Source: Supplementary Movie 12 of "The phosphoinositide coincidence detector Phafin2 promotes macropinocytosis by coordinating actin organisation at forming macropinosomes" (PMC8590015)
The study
The authors use live imaging of cultured human cells to ask what Phafin2, a protein with lipid-binding PH and FYVE domains, does in macropinocytosis, the actin-dependent uptake of extracellular fluid into large vesicles (macropinosomes) that form from cup-shaped membrane ruffles.

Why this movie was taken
It belongs to experiments following individual macropinosomes in cells without Phafin2. The cells are hTERT-RPE1 human retinal pigment epithelial cells with Phafin2 knocked out by CRISPR/Cas9, stimulated with hepatocyte growth factor to increase macropinocytosis. One grey-scale panel is shown. The marker is not named for this movie; it is probably MyrPalm-mCherry, a plasma membrane marker used in the related experiments to outline forming macropinosomes, so bright means more labelled membrane. Deconvolved fluorescence images, one every 5 s, 9 frames; the printed clock runs from 0 to 40 sec. The scale bar is probably 1 µm, as in the related figure.

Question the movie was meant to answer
What happens to the shape, size and surrounding membrane of individual macropinosomes over time in cells lacking Phafin2?

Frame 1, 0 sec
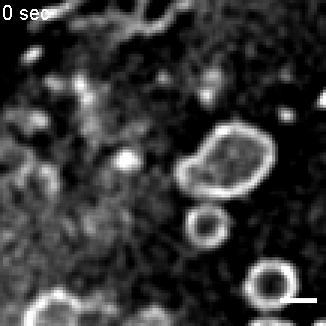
These knockout cells can still fold plasma membrane into large, fluid-filled compartments, so losing Phafin2 has not abolished the early steps of macropinocytosis. In other work, HGF activates its receptor Met, and PI3-kinase and Rac signalling then drive actin to push up ruffles. These curve into cups and close, and the new vesicle must pass through the cortical actin, shed its own coat, round up and mature as its phosphoinositides change. Phafin2's PH and FYVE domains bind such lipids, so it could link membrane identity to actin release. The movie probes whether vesicles complete this passage without it.

Labelled membrane, probably marked by MyrPalm-mCherry, outlines one large, lobed compartment with an indented side, nearly 3 µm long if the bar is 1 µm. Its irregular outline suggests a young macropinosome, probably still deformed by cortical actin, although actin is not labelled here and fusion of two vesicles could give the same shape. Its rim looks continuous, but a single plane cannot exclude an opening to the surface above or below. Two nearby vesicles, about 1.2 and 1.5 µm wide, are already round, as expected of sealed vesicles under little outside force. Folded membrane near the upper cell edge is probably ruffle, and the small bright spots may be small vesicles or ruffle tips.

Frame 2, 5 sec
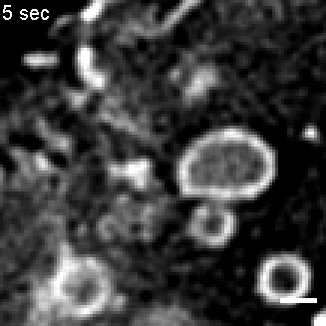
The large macropinosome relaxes within 5 s: the indented side fills out and the lobed outline becomes a smooth oval, still about 2.7 µm long. With little change in outline size, this looks like a change of shape rather than swelling or shrinkage. Probably a local inward push, perhaps from cortical actin, eased and let membrane tension and internal pressure smooth the wall. Rounding after a recent fusion, or rotation through the focal plane, could look similar. The vesicle is not yet spherical, because its side facing the small neighbour stays flattened with a blunt corner, so some constraint probably remains.

That neighbour now almost touches it and its rim looks fainter there, but the two lumens remain separate, so fusion is not shown. The other round vesicle shifts about 0.4 µm without deforming. Near the cell edge, membrane folds rearrange into new bright ridges, so ruffling remains active without Phafin2. Another large ring, only partly in view at 0 s in the lower ruffle, moves about 1.1 µm and now shows its whole outline, with dense membrane along one side, possibly ruffle or tethered vesicles.

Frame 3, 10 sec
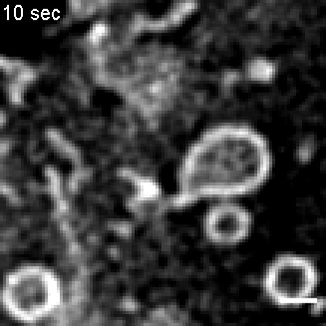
The large macropinosome is being drawn out rather than continuing to round up. The blunt corner left at 5 s has become a tapered point with a short membrane stalk, about 0.5 µm long, reaching toward a bright patch of folded membrane. Its body is now a teardrop about 2.4 µm long, with a smooth, taut wall elsewhere, so the force probably acts locally at that corner. Actin or a microtubule motor might be pulling there, the vesicle might be squeezed from the sides, or a narrow neck might still join it to surface membrane. The dim gap before the bright patch leaves continuity, and any opening, unproven. The slightly smaller outline could reflect tilt or focus as well as lost volume.

The small neighbour has a complete rim and has shifted along the large vesicle, which argues against fusion between them. A thick-rimmed ring now lies at the lower far side; it may be the earlier one, displaced by about 1.4 µm. Ruffle folds keep rearranging.

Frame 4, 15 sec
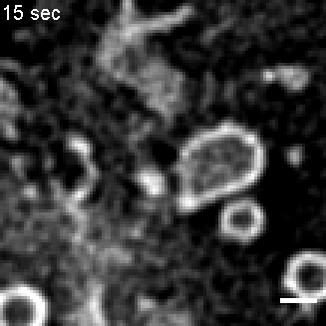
The large macropinosome loses its drawn-out stalk, but it does not round up. The stalk has shortened into a bright knob at the same corner, and the bright membrane patch it pointed toward remains separate. Probably the pull eased and the extra membrane collapsed back onto the vesicle, although scission or the stalk tilting out of the plane could look the same. A lasting in-plane neck to the surface now seems less likely.

The body is about 2.7 µm long on its new diagonal axis, with straighter sides and distinct corners, so uneven force probably still acts on it, perhaps from cortical actin. The wall facing the patch is fainter and broader, as expected if it slopes through the focal plane, but an opening there cannot be excluded.

The small neighbour slides about 0.4 µm and a dark gap now separates the two, further evidence against fusion. The other round vesicles each move about 0.5 µm with little deformation, so vesicles without Phafin2 are still mobile.

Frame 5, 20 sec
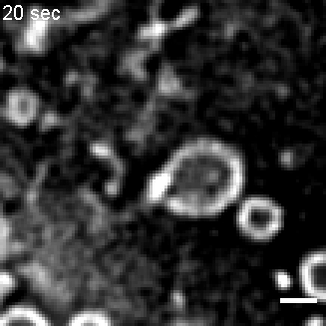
The large macropinosome rounds up again while its wall comes against bright membrane on its edge-facing side. Its body goes from an angular, elongated outline to a near-circle about 2.2 µm across, enclosing a similar area, so the forces holding its corners have probably eased without much fluid loss. The corner knob and the separate patch seen at 15 s are replaced by one bright body about as large as both together, so they have probably merged, although one may simply have left the plane. The vesicle's centre shifts about 0.6 µm toward the edge while its small neighbour slides about 0.5 µm the other way, still round and separate, so a local link probably holds or pulls the large vesicle.

From the bright body a faint strand about 1 µm long now leads on toward the ruffled edge; none is evident on that path at 15 s. It could be a thin tubule or neck joining the vesicle to surface membrane, or a ruffle fold that happens to lie in line, so the connection I called less likely at 15 s is open again. The lumen is still full.

The ruffle sheet breaks into smaller folds, and a thick-walled ring, about 0.9 µm wide, appears near the edge, newly formed or moved into focus.

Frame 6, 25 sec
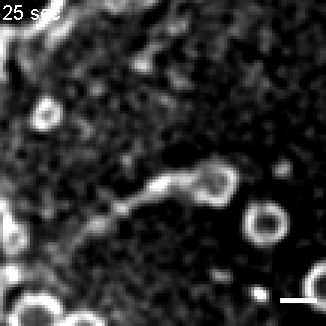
The large macropinosome collapses within 5 s, probably by emptying through a connection at the bright patch it met at 20 s. Its body shrinks from about 2.2 to 1.3 µm across, a loss of roughly 80% of its volume if it is near-spherical. The patch and the far wall barely move, so the vesicle deflates from the patch side. The neighbour keeps its size and sharp rim, so a general focus shift is unlikely, though a local tilt could exaggerate the loss.

Membrane runs from the vesicle through the patch as a beaded tail, bright for about 2 µm and fainter beyond, probably holding some of the wall left over as fluid escaped. The tail follows the path of the faint strand seen at 20 s, now roughly twice as bright and longer, so a thin link toward the edge was probably in place before the vesicle emptied. Reopening to the cell surface fits best, making the patch more likely a neck or fusion site than a passive tether. Squeezing or pulling of fluid into a tubule remains possible, as neither the opening nor actin is visible. The rounding at 20 s was therefore not stable maturation.

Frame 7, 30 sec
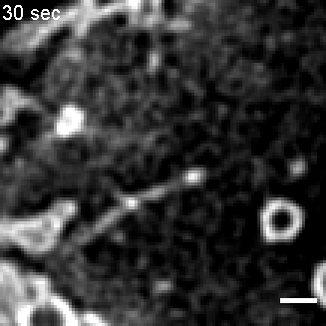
The large macropinosome finishes collapsing: its lumen is gone and only a thin membrane thread about 3.7 µm long remains. A bright knob sits at the inner end, about 1 µm inward of the old patch and nearer to where the vesicle body lay, so it is probably the last of that body; the patch itself has spread into the thread. The far wall has retracted roughly 1 µm to the knob. A second bead along the thread is probably the one already on the 25 s tail. The thread fades out close to ruffled membrane near the cell edge. The neighbour keeps a sharp rim and dark lumen, so general defocus does not explain the loss.

The thread looks no wider than a single vesicle wall, about 0.35 µm and set by the optical blur, so it can hold only a small part of the lost fluid. Release to the outside, with much of the wall flowing back into the surface membrane, fits best, though no opening is resolved; in related RPE1 recordings, macropinosomes that failed to mature invariably fused back with the plasma membrane (PMC8325962). The failure is selective, but the surviving neighbour may be an older vesicle already past this step. Incomplete closure or persistent cortical actin could have left the large one vulnerable.

The thick-walled small ring nearer the edge moves about 0.7 µm and its lumen almost disappears, which could be compaction or tilt. The edge ruffles continue to remodel.

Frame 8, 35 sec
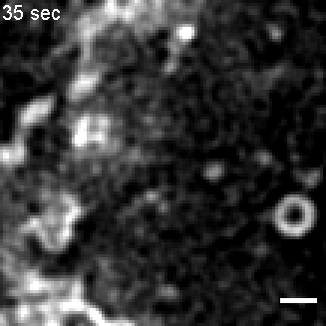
The leftover membrane of the collapsed macropinosome is being dismantled. The 3.7 µm thread has disappeared as a continuous structure, leaving a faint piece about 1 µm long along its former path and a separate, dimmer spot about 0.6 µm inward of the old knob. No lumen returns, which makes a brief squeeze or tilt of an intact vesicle unlikely. The wall has probably drained into the surface membrane or broken into small carriers. If the spot is the old knob, it may be a scission product, but 5 s sampling cannot prove that, and part of the thread may have left the focal plane.

The surviving neighbour moves about 0.4 µm yet stays round and about 1.2 µm wide, so the loss remains selective. The compacted small structure near the edge opens into irregular bright strands around a dimmer centre, leaving ruffle folding or tilt possible. The edge ruffles break up and refold, so surface remodelling continues without Phafin2.

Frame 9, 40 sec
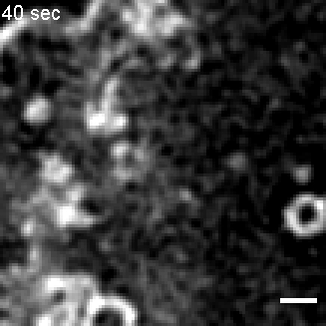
The collapsed macropinosome does not refill, so its loss lasts through the final 10 s of the movie. The short thread piece is no longer recognisable, and only faint spots remain in that area. The dim spot that may be the old knob has probably moved about 0.7 µm inward and faded further, as a small carrier might, although a focus change could also dim it.

The surviving neighbour shifts about 0.3 µm and keeps its round shape, dark lumen and size. One macropinosome therefore fails while another remains intact nearby, so losing Phafin2 does not doom every vesicle at the same time, although the survivor's age is unknown and it may already have matured. Defective release from cortical actin could explain the failure, but without an actin marker or a wild-type cell here that remains a hypothesis.

Surface membrane keeps remodelling: the edge folds regroup into a branched cluster and compact patches. In the lower ruffle, a thick-rimmed vesicle that was already partly in view in earlier frames moves about 0.8 µm inward, its dark lumen now about 1 µm wide in view and bordered by dense membrane. It is more likely a macropinosome travelling inward than a cup forming now.

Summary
In macropinocytosis, actin-driven ruffles close around fluid, and the new vesicle must pass through cortical actin, stay sealed and mature. Known phosphoinositide changes accompany this passage, and Phafin2's PH and FYVE domains could read them. These knockout cells still ruffle and form large vesicles. One lobed macropinosome, nearly 3 µm long at 0 s, smoothed by 5 s, drew out a stalk toward a bright membrane patch at 10 s, became angular at 15 s and rounded to about 2.2 µm against bright membrane at 20 s, when a faint strand already led from there toward the ruffled edge. It then shrank to about 1.3 µm by 25 s as that strand brightened into a beaded tail, became a thread by 30 s and had largely dispersed by 35–40 s. Reopening and fusion with the surface membrane is the likeliest explanation, but no opening was resolved; in related RPE1 work, macropinosomes that failed to mature invariably fused back with the plasma membrane (PMC8325962). A round neighbour, about 1.2 µm wide, kept its shape and size throughout. Uneven cortical actin forces could explain the deformation, although actin was not labelled.

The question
Without Phafin2, one macropinosome changes shape repeatedly, loses its lumen within about 10 s and forms a transient membrane tubule that soon disperses, while a smaller neighbour stays intact. The collapse is clear at 20, 25 and 30 s, and the frames at 35 and 40 s show no refilling. Earlier deformation is clear at 0, 10 and 15 s. The movie therefore answers clearly what happened to this vesicle, but only partly what happens to macropinosomes in knockout cells. It shows one failure, with no wild-type or rescued cell. In the study's companion recordings, another knockout macropinosome collapses just as abruptly without gaining the PtdIns3P probe 2xFYVE, whereas a wild-type one rounds up, gains 2xFYVE and persists. That supports a role for Phafin2, but this movie alone cannot show that its loss caused the collapse, where the fluid went, or whether actin was involved. The neighbour's age is also unknown, so its survival may only mean it had already matured.

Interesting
1. The surviving neighbour travels about 2.7 µm away from the ruffling edge in 40 s, but this is not special to it: a second round vesicle moves inward at a similar pace, and ruffle folds and a small ring nearer the edge move faster, about 0.13 µm/s. A shared inward flow, or movement of the whole cell, probably carries them. The large vesicle is the exception: it stays nearly still for 15 s, then shifts toward the edge, as if tethered there. The difference in motion is clear; the tether is a guess. Track many vesicles with labelled actin.

2. The large vesicle rounds up just before it empties, with the faint strand already present. The companion knockout vesicle also rounds in the frame before collapse, and the wild-type one rounds as it matures, so rounding alone does not predict survival. The strand suggests that a link to the surface precedes the leak. I am moderately sure of the order, less of the link. Faster volume imaging with a pH-sensitive surface-labelled probe and a fluid dye could test it.

3. The final thread is no wider than the optical blur. If 0.1–0.2 µm thick, it holds only about 1–2 µm² of membrane, against roughly 11–15 µm² for the rounded vesicle, so most of the wall probably rejoined the surface. The large vesicle's hazy lumen might mean it was flattened, but a round ring near the edge is at least as hazy, so out-of-focus ruffle membrane is an equal explanation. Fast z-stacks would tell.

